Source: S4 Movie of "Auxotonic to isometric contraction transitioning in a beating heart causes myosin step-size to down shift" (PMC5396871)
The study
The authors tag the myosin lever-arm in the heart ventricle of transgenic zebrafish embryos (3-4 days post fertilization) with human ventricular regulatory light chain fused to photoactivatable GFP. They image sparsely photoactivated molecules by inclined-light (HILO) fluorescence microscopy, with the heart slowed by the anesthetic tricaine to 50-60 beats per min or briefly stopped by a higher dose, to measure lever-arm orientation over time.

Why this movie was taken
It is one of four example recordings (S1-S4) of single myosin candidates. The grey square is an 11x11 pixel crop of the camera image around one candidate; brighter means more detected light. The slider and buttons above are player controls, not data. Camera images were taken at 10 per second; it is not stated that each file frame is one camera image. No clock or scale bar. The caption gives only a data file name, so whether this heart was beating or stopped is unsure.

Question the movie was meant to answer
How does the fluorescence in this small patch behave over time, and can it be attributed to one tagged myosin?

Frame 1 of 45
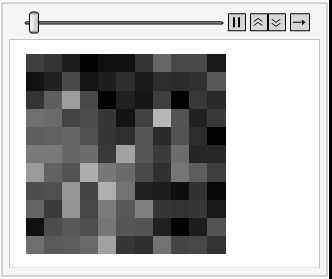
The patch lies in the ventricular wall of a living zebrafish embryo, where cardiomyocytes pack myosin into the thick filaments of their sarcomeres. Each myosin head binds actin and hydrolyses ATP, and its lever-arm, a helix stiffened by the essential and regulatory light chains, swings to turn a small change at the active site into filament sliding. Here some lever-arms carry human regulatory light chain fused to photoactivatable GFP, which stays nearly dark until violet light converts it. Sparse conversion should leave single lit lever-arms among many dark ones. Because GFP absorbs and emits as a dipole, a lone tag's brightness and spot shape depend on how its lever-arm is tilted, so its light can report orientation until it bleaches.

At this moment no single tagged myosin stands out. Isolated bright pixels are scattered without the compact, several-pixel peak expected of one emitter, as photon and camera noise would produce. One side of the patch is broadly brighter than the other, probably from tissue autofluorescence or out-of-focus activated tags. The candidate may be unconverted, in a dark state, poorly oriented for excitation, or simply too dim; one frame cannot separate these, nor show whether the heart is beating.

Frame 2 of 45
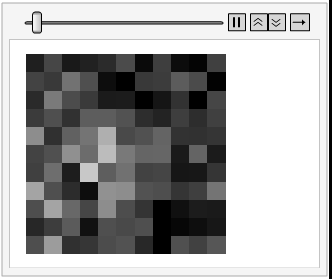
No tagged myosin has clearly switched on over this step. The brightest pixels have moved to new places. Three of them now touch near the middle of the patch, but nearly black pixels sit right beside them. A single activated GFP should spread its light smoothly over its neighbours, so this grouping is as likely to be chance photon and camera noise as a dim lever-arm tag.

The side that was brighter before is still broadly brighter, while individual pixels there flicker. This supports a real, diffuse source in the ventricular wall, probably autofluorescence or out-of-focus tagged myosins, and it shows no obvious shift of tissue between the two frames. That does not mean the heart is stopped, because two frames could fall at similar points of a beat. The heads here may also be cycling unseen: single human β-cardiac myosins can make their working stroke within 0.2 milliseconds of binding actin [PMC6748826], far faster than a tenth-of-a-second camera image, and an unconverted tag reports none of it.

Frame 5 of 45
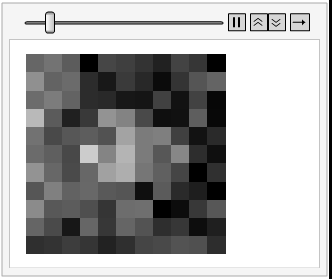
A weak, localized light source now seems to be present in this part of the ventricular wall, possibly one photoactivated GFP riding on a myosin lever-arm. The central pixel has stayed among the brightest for three frames running, and by now several touching neighbours glow with it, as light from a point emitter should spread. Pure camera noise would rarely favour the same place repeatedly, so the central grouping I earlier called as likely chance now looks more like an early sign of a dim source.

The glow shows no clean jump from dark to lit, so activation of a single tag is not demonstrated. It extended toward the brighter side of the patch one frame ago and is now more central. Lever-arm tilt could reshape a dipole's spot, and wall motion could shift it, but at this signal level photon noise is enough. The diffuse background persists, so out-of-focus tags or autofluorescence may also contribute.

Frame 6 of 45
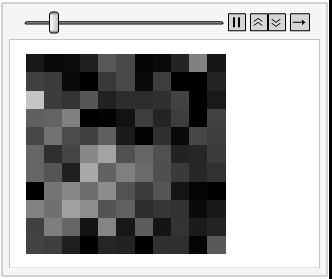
The candidate source has not held steady: the central pixel has dimmed to roughly half its previous level, and the remaining glow is a looser group offset by a pixel or two toward the brighter side. The central area as a whole lost about a third of its light, more than most other steps so far. This weakens my last note's case for one fixed tagged lever-arm, though it does not rule one out.

The diffuse background also dimmed, mostly at one corner of the usually brighter side; the rest of that side and the opposite corners changed much less. One corner and the candidate dimming together could mean that the ventricular wall moved slightly or shifted in focus, but so uneven a loss is weak evidence for that, and one noisy step cannot show a heartbeat. A lever-arm stroke is known to span only about 10 nanometres or less, probably too small to carry the spot this far; sarcomere shortening or wall motion could. GFP blinking or lever-arm tilt could dim the spot without touching the background. Photon noise still could account for much of the difference, and no clean single-step loss marks bleaching.

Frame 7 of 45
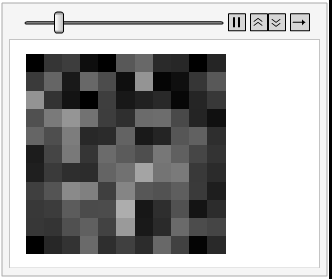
The candidate has not settled into one lit myosin lever-arm. The compact group beside the centre, on the brighter side, has largely faded, and a moderate glow now lies across the centre and toward the formerly darker side. Its brightest pixel is a pixel or so off centre, while the central pixel itself stays only moderate, so no clear switch-on or bleaching step has occurred.

The background has changed too, leaving the patch more even. Most of that comes from the darker side, which rose by about half, while the brighter side lost a smaller amount and even gained in one corner. My earlier picture of a stable diffuse source now looks too firm. Ventricular wall motion carrying out-of-focus tags or autofluorescent material past the patch could explain this. One reversal does not establish a beat, however, and photon noise could produce much of it. With this much unexplained change, the spot's wandering cannot yet be read as lever-arm rotation.

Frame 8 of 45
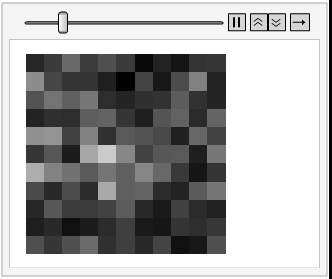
The source in this part of the ventricular wall has brightened again, so a single photoactivated GFP on a myosin lever-arm remains possible. One pixel beside the centre is now the brightest in the patch, its two neighbours along the row are raised, and the glow is back toward the originally brighter side. However, a pixel just above the peak is nearly as dark as background and a second bright pixel sits two below, so it is still not the smooth spot expected of one emitter.

The diffuse light did not return with it. Both sides of the patch gained about equally, so the evening-out of my last note persists. The candidate can therefore regain light without a matching change on the brighter side, which argues against one wall or focus shift carrying both; GFP blinking, lever-arm tilt or photon noise could act on the spot alone. A full heartbeat would probably displace the tissue by micrometres, enough to sweep a molecule out of so small a patch, so this small change argues weakly against strong contraction here. No lasting step shows either.

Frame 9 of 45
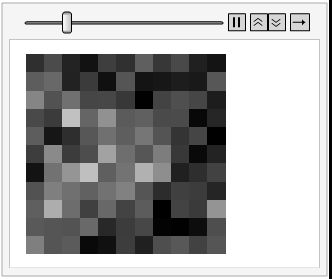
The tissue around the candidate has brightened while the candidate itself has neither built up nor been lost. The pixel that led last time has lost its dominance, and the brightest pixels are now several, separated across the middle and the originally brighter side. Between them lies a moderate glow broader than one sharply focused GFP should give. Yet the total light around the centre is at least as high as in my last note, so the recovery seen then has held for a second frame, even though its shape has changed; photon noise alone can rearrange so dim a spot.

The diffuse excess has grown on the usually brighter side, especially in its formerly dim lower part, while the opposite side has darkened. A tilting lever-arm could reshape its own spot but would not readily lift this wider area. Out-of-focus tags or autofluorescent material, perhaps shifted slightly by wall movement, fit better, and a dim single tag could still be hidden in that light. Similar swings have already reversed, so this is neither a lasting activation nor bleaching, nor evidence of a heartbeat.

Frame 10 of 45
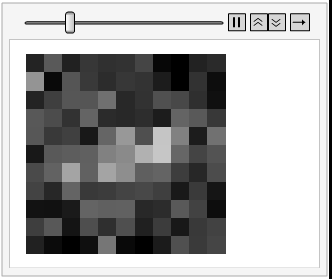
A localized source in the ventricular wall now stands apart from the diffuse light, which keeps a photoactivated GFP on one myosin lever-arm possible. The broad excess has fallen sharply, especially in its lower part, while touching pixels through the centre stay lit and the central pixel is slightly brighter. Because the two signals moved in opposite directions, they probably come from different sources.

The glow is still not a clean single-emitter spot. It forms an uneven oblique band, with its two brightest pixels about two pixels off centre toward the usually darker side. A tilted dipole can skew its image, but a second dim tag, wall motion during the exposure or photon noise could also stretch it this way. The background loss could reflect a small focus or tissue shift; neither a lever-arm stroke nor a heartbeat can be read from this one change.

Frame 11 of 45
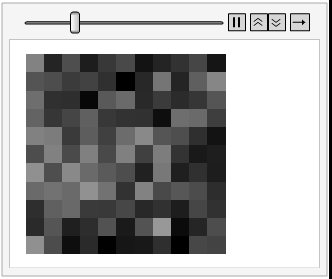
The candidate has lost its local glow, so no photoactivated GFP on a single myosin lever-arm can be followed through this step. The oblique band has broken up: its two brightest pixels fell to about four-tenths and six-tenths of their former level, and the central area as a whole lost about a third of its light. The central pixel stays moderately lit, but its neighbours on either side are now dim, which is not how one emitter's light should spread. My last note's statement that a localized source stands apart now looks premature.

Meanwhile the diffuse light has returned to its usual side, while the opposite side is unchanged overall. The ventricular wall may have moved slightly, bringing out-of-focus tags or autofluorescence back as the local source left focus. A GFP entering a dark state, or a lever-arm tilting to an unfavourable angle, could also dim the spot but would not explain the returning background. Photon noise remains a strong alternative, and similar dimming has reversed before, so this is not yet bleaching.

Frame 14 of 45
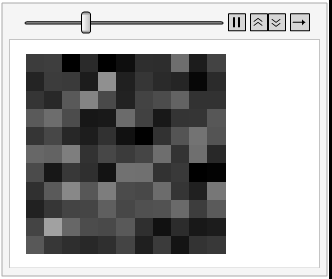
The tagged lever-arm candidate flared briefly and then vanished, so a photoactivated GFP may have emitted for about one frame. One frame ago, a group of touching pixels just off centre, toward the usually brighter side, lit about as strongly as the best earlier glows. That clustering is harder to explain by photon noise than scattered peaks. By now those pixels have fallen to about the level of their surroundings, the central pixel is dim too, and the centre is no brighter than the tissue around it. This is the most complete loss so far, and it is deeper than pixel-to-pixel noise alone should give.

The flare was uneven and stretched over several pixels, so it may hold more than one tag or a source blurred by wall motion. GFP blinking or bleaching could end it abruptly, and only its return would favour blinking. The diffuse light on the usually brighter side barely changed as the centre went dark; the patch looks more even because the opposite side rose. This offers little support for a focus or tissue shift dimming both, or for my last note's picture of local and diffuse light trading places. Lever-arm tilt away from a favourable angle would also dim the centre alone.

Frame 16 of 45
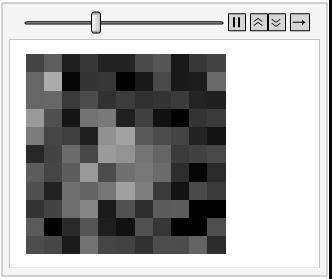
A localized source in the ventricular wall has come back and lasted into a second frame, which keeps a photoactivated GFP on a myosin lever-arm plausible. One frame ago a compact group lit up at the centre, and now touching pixels through the centre still glow over a wider area, with the central pixel bright in both frames. Camera noise rarely repeats like that, and the first few frames of the record showed a similar run, about as bright and in the same place. If this is the same emitter that flared before, its complete loss in between was not bleaching, and GFP blinking fits better. A newly converted tag nearby would look similar.

The light has spread, and its brightest part has shifted a pixel or two toward the usually brighter side, with a separate bright spot below and a darker pixel within the glow. Lever-arm tilt could skew a dipole's image, but defocus, wall motion, a second tag or photon noise could also do this. The side-to-side contrast of the diffuse light has partly returned, mostly because the darker side fell, so background still contaminates the signal, and attribution to one myosin remains unproven.

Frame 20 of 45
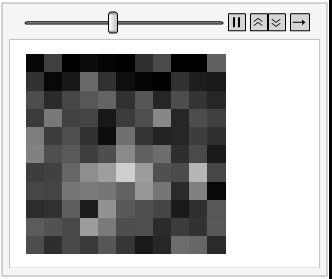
The candidate source has returned rather than glowed continuously, so a blinking photoactivated GFP on a myosin lever-arm is plausible but still unproven. It held near the centre at first, then lost its peak for about a frame while the brightest pixels lay well toward the usually brighter side. It has now regathered into the strongest peak of this interval, beside the central pixel, with graded light in several neighbours. That corrects my last note: the source had come back, but calling it lasting was premature.

The peak pixel was also bright before the loss, so if this is one emitter, it did not bleach. Background along one edge has fallen while the peak rose, which argues against a uniform rise in illumination. The glow remains lopsided, however, and a second tag, wall motion or photon noise could explain its wandering. The several-pixel excursion is probably too large for a lever-arm swing, and no regular heartbeat can be read here.

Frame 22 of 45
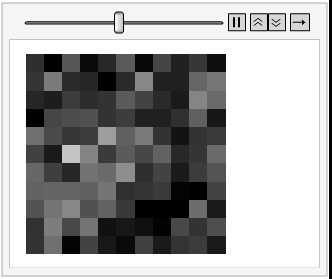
The candidate has dimmed again, so a photoactivated GFP on one myosin lever-arm may have gone into a dark state or left focus, but nothing identifies either. The group around last note's peak lost light over two frames rather than in one clean step. The peak pixel first fell to near background while its touching neighbours stayed moderately lit, then partly recovered as the rest faded. A single emitter switching off should dim its whole spot together, so that dark pixel inside a glow is more likely photon noise, and the sharpness of last note's peak may have been partly noise too.

The wall beside and below the candidate has also darkened broadly on one side, while diffuse light persists on the other. A small tissue or focus shift could explain both losses; lever-arm tilt alone could not. The brightest pixel now sits well off centre with dark pixels touching it, so it is weak evidence for a second tag. Earlier dimming reversed, so bleaching cannot be claimed.

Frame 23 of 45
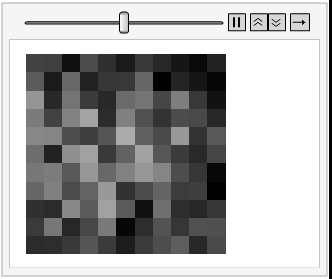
Light has returned to this part of the ventricular wall, but mostly as a broad rise rather than one tagged lever-arm switching on. The middle and usually brighter side have regained a patchy glow, and the deepest shadow beside the candidate has partly lifted, while the far edge has darkened. Out-of-focus tags or autofluorescence, moved by a small tissue or focus shift, fit this better than lever-arm tilt.

Within that glow, touching pixels just off centre, toward the usually darker side, are now moderately bright, and most of them were dim one frame ago. A photoactivated GFP leaving a dark state could do this, so the latest dimming need not mean bleaching. But the central pixel hardly changed, and pixels as bright lie scattered several pixels away, so noise or several tags remain just as likely. The isolated peak from my last note has faded into its surroundings, which weakens it further as a second tag.

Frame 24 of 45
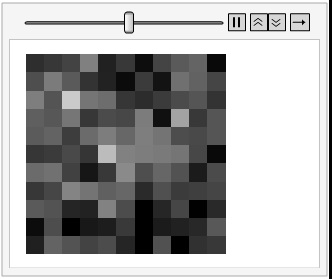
The local light in this patch of ventricular wall has become more continuous. A photoactivated GFP on one myosin lever-arm could be contributing, but the glow does not form one clear spot. The central pixel has brightened modestly within a band of touching, similarly lit pixels reaching toward the usually darker side. Meanwhile, the tissue just beside the candidate on the usually brighter side has lost much of its patchy glow, though the upper part of that side brightened, so the broad rise in my last note only partly faded.

A sharply focused emitter should peak and fall off smoothly, whereas this band is nearly flat. Its brightest pixel lies at one end, was dim one frame ago and touches dark pixels, so photon noise probably exaggerates it; a still brighter pixel lies well away from the centre. Defocus or several tags could make the plateau. The far corner of the darker side has also lifted, so a small wall or focus shift is possible, and lever-arm rotation cannot be isolated.

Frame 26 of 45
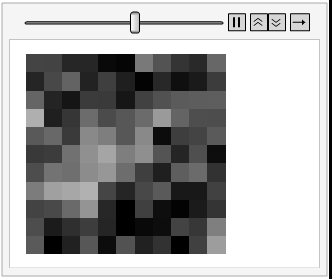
The tissue on the usually brighter side of the candidate has lit up in one step, as an activated GFP leaving a dark state could do, but the glow is too large and lopsided to assign to one myosin lever-arm. The plateau from my last note broke up first. Then a dozen or so touching pixels brightened together, running obliquely from beside the centre into an area that had been dark one frame earlier. Noise rarely lights so many neighbours at once, so real light probably contributes.

The glow has two brighter parts a few pixels apart, which suggests two tags, or one source smeared by wall motion or defocus. Lever-arm tilt could skew a single spot, but probably not this far. The far upper corner of the darker side also brightened while the upper corner of the brighter side dimmed, which argues against a uniform illumination rise but leaves a small wall or focus shift possible. One correction: the pixel I dismissed as probably exaggerated by noise has stayed raised throughout and now sits inside the glow, so some of its light was probably real.

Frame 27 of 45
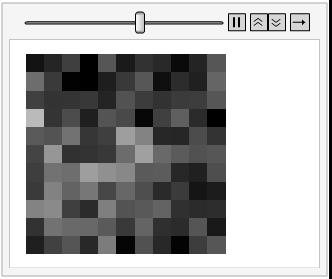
The glow that lit up last time has broken apart rather than persisting as one lit myosin lever-arm. Several touching pixels in its core, just beside the centre, dropped to background in one step, and the second bright part farther out dimmed. A short row below them stayed bright, and pixels on the darker side of the centre held or brightened. A single GFP switching off should take its whole spot with it, so the remaining arc with a dark notch suggests noise on a broad source, or more than one tag. This weakens my last note's reading of two distinct tags, since neither part kept its shape.

Tissue below the candidate, very dark one frame earlier, has lifted broadly. Out-of-focus tags or autofluorescence shifted by slight wall movement could do that; lever-arm tilt would not. An edge pixel stayed bright in both frames with mostly dim neighbours, so it is poor evidence for another myosin. Bleaching cannot be claimed.

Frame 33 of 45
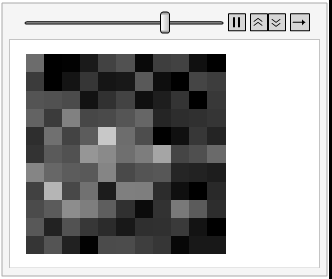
A localized emitter near the patch centre gave its strongest showing so far, which favours a photoactivated GFP on a myosin lever-arm more than any earlier interval. Just after the last note, four touching pixels at and beside the centre lit together, with the brightest peak yet and graded light below. The central pixel stayed raised for four frames, dipping once and recovering, then fell back to about its starting level. My last note leaned too far toward noise on a broad source.

The source still does not isolate one myosin. When it recovered, a second bright group appeared below it and much of the tissue brightened too, so another tag or a slight focus shift probably contributed. GFP blinking or lever-arm tilt could explain the dip, but photon noise could as well. Now the remaining glow is weaker and leans toward the usually brighter side. The fall was partial, not a drop to darkness, so bleaching is not shown. The source's staying near one place argues against large wall movement during those frames.

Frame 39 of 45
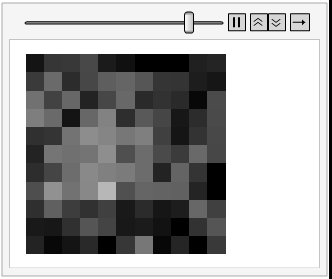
The local source near the patch centre has kept shining while its apparent shape kept changing, so a photoactivated GFP on one myosin lever-arm remains plausible but unproven. After an initial scattered glow, a block of six touching pixels lit with unusually even light, including the central pixel. The block stretched toward the usually darker side one frame later, then gathered into a stronger peak just beside the centre. Repeated clustering over three frames is hard to explain by camera noise alone. If this is the emitter from my last note, its fall there was not bleaching.

The peak then weakened and the light broadened. Now a nearly flat glow of about twenty touching pixels extends toward the usually brighter side, with the central pixel dimmer and the brightest pixel at the lower edge. Yet the light of the central area above its surroundings varied no more than pixel noise would produce, and never fell back to the surrounding level as it did before. The reshaping is therefore mostly noise on a steady, rather broad source, and needs no lever-arm tilt, wall movement or coming and going of tags. No single-step loss appears, and the irregular shifts reveal no heartbeat.

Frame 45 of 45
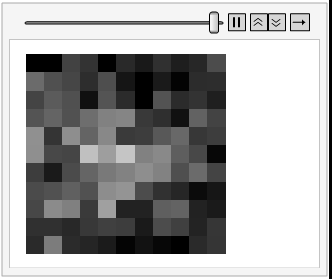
A source near the patch centre stays lit to the end, strengthening the case for a real local emitter such as a photoactivated GFP on a myosin lever-arm. The flat glow of my last note first narrowed to an oblique band. The peak then lay about two pixels below the centre, moved to the central pixel and on to its near neighbours, and one frame ago formed the most point-like spot so far, a graded group about two by three pixels. Now the central pixel is the brightest, but a second peak of almost equal light lies two pixels toward the usually brighter side, and the glow has widened again.

Through all this the central light stayed nearly constant. Since the bright showing described two notes ago it has averaged about 60% more above its surroundings than before, with no return to darkness, and its flicker and wandering are no larger than noise on a fixed spot would give. The doublet therefore needs no second tag, and lever-arm rotation cannot be read by eye. The lasting rise could be a newly converted tag, a blinking GFP that stopped going dark, or a better focus; it is not a clean single step. If these are successive camera images, 45 of them would span about four slowed beats, and the source's staying in one place without an obvious regular excursion favours a stopped heart or little local wall motion. No bleaching occurs, so one myosin remains plausible but unproven.

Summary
Cardiac myosin heads bind actin, hydrolyse ATP and swing their lever-arms to slide filaments and contract the ventricle. A photoactivated GFP on the regulatory light chain can report lever-arm tilt, because its emission depends on orientation, but blinking, focus and tissue movement also change its light.

Averaged over time, a local source sits at the same place near the centre from the first frames to the last. Over frames 1–26 it flickers more than pixel noise allows: it glows at frames 3–5, 10 and 13, falls to the level of its surroundings at frame 14, returns at frames 15–17 and nearly vanishes again at frame 21. From about frames 27–28, which hold the brightest peak, its light above the surroundings averages about 60% higher and stays steady to frame 45. Changes of shape in that later part, including the flat glow at frame 39, the point-like spot at frame 44 and the doublet at frame 45, are no larger than noise on a fixed spot would give. If frames are successive camera images, the record lasts about 4.5 seconds. No lever-arm stroke or heartbeat could be read.

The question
The movie answers partly. The fluorescence flickers, then brightens and holds, always near one place, which favours a real local emitter over camera noise. The crop was chosen around a candidate, so a central source is partly expected, but its later brightening is confined to the centre and was not built in by the crop.

Attribution to one tagged myosin is plausible but not shown. In earlier work on zebrafish skeletal muscle, single tags were identified by stepwise activation and stepwise bleaching back to background [PMC4892436]; here the lasting rise is not a clean step and no bleaching occurs. The time-averaged spot is also broad, about 4 by 6.5 pixels at half height. Earlier work on muscle fibres used 4 or 9 pixels for an in-focus point image [PMC3035662]; if the optics here are similar, defocus, several tags or movement must contribute. Frames 1 and 8 show how easily isolated bright pixels can mislead. Lever-arm orientation would need quantitative fitting of the spot.

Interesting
1. The central source is lost and returns (frames 13–15), then stops flickering after about frame 27. The loss at frame 14 exceeds pixel noise, and the light on the usually brighter side hardly changed with it. GFP blinking is possible, as are lever-arm tilt and focus drift; my confidence in blinking is low to moderate. Polarization-resolved recording at several laser powers, compared with fixed tissue, could help: blinking should change with laser power, while tilt should change polarization.

2. Two of the three companion recordings dim across the whole patch every four frames or so; this one shows at most a faint ripple of about 4%. Little wall motion or a stopped heart here is my guess. The rhythm in the companions need not be a heartbeat: at 10 images per second it would be over 2 per second, faster than the slowed 50–60 beats per min. Simultaneous brightfield imaging would settle this.

3. Diffuse light favours one side in every frame. I am confident it is real, but not of its source: out-of-focus tags or autofluorescence. It does not rise and fall with the central light, so a single wall or focus shift driving both is not supported. Imaging before activation, untagged siblings and a sarcomere marker could separate the sources.

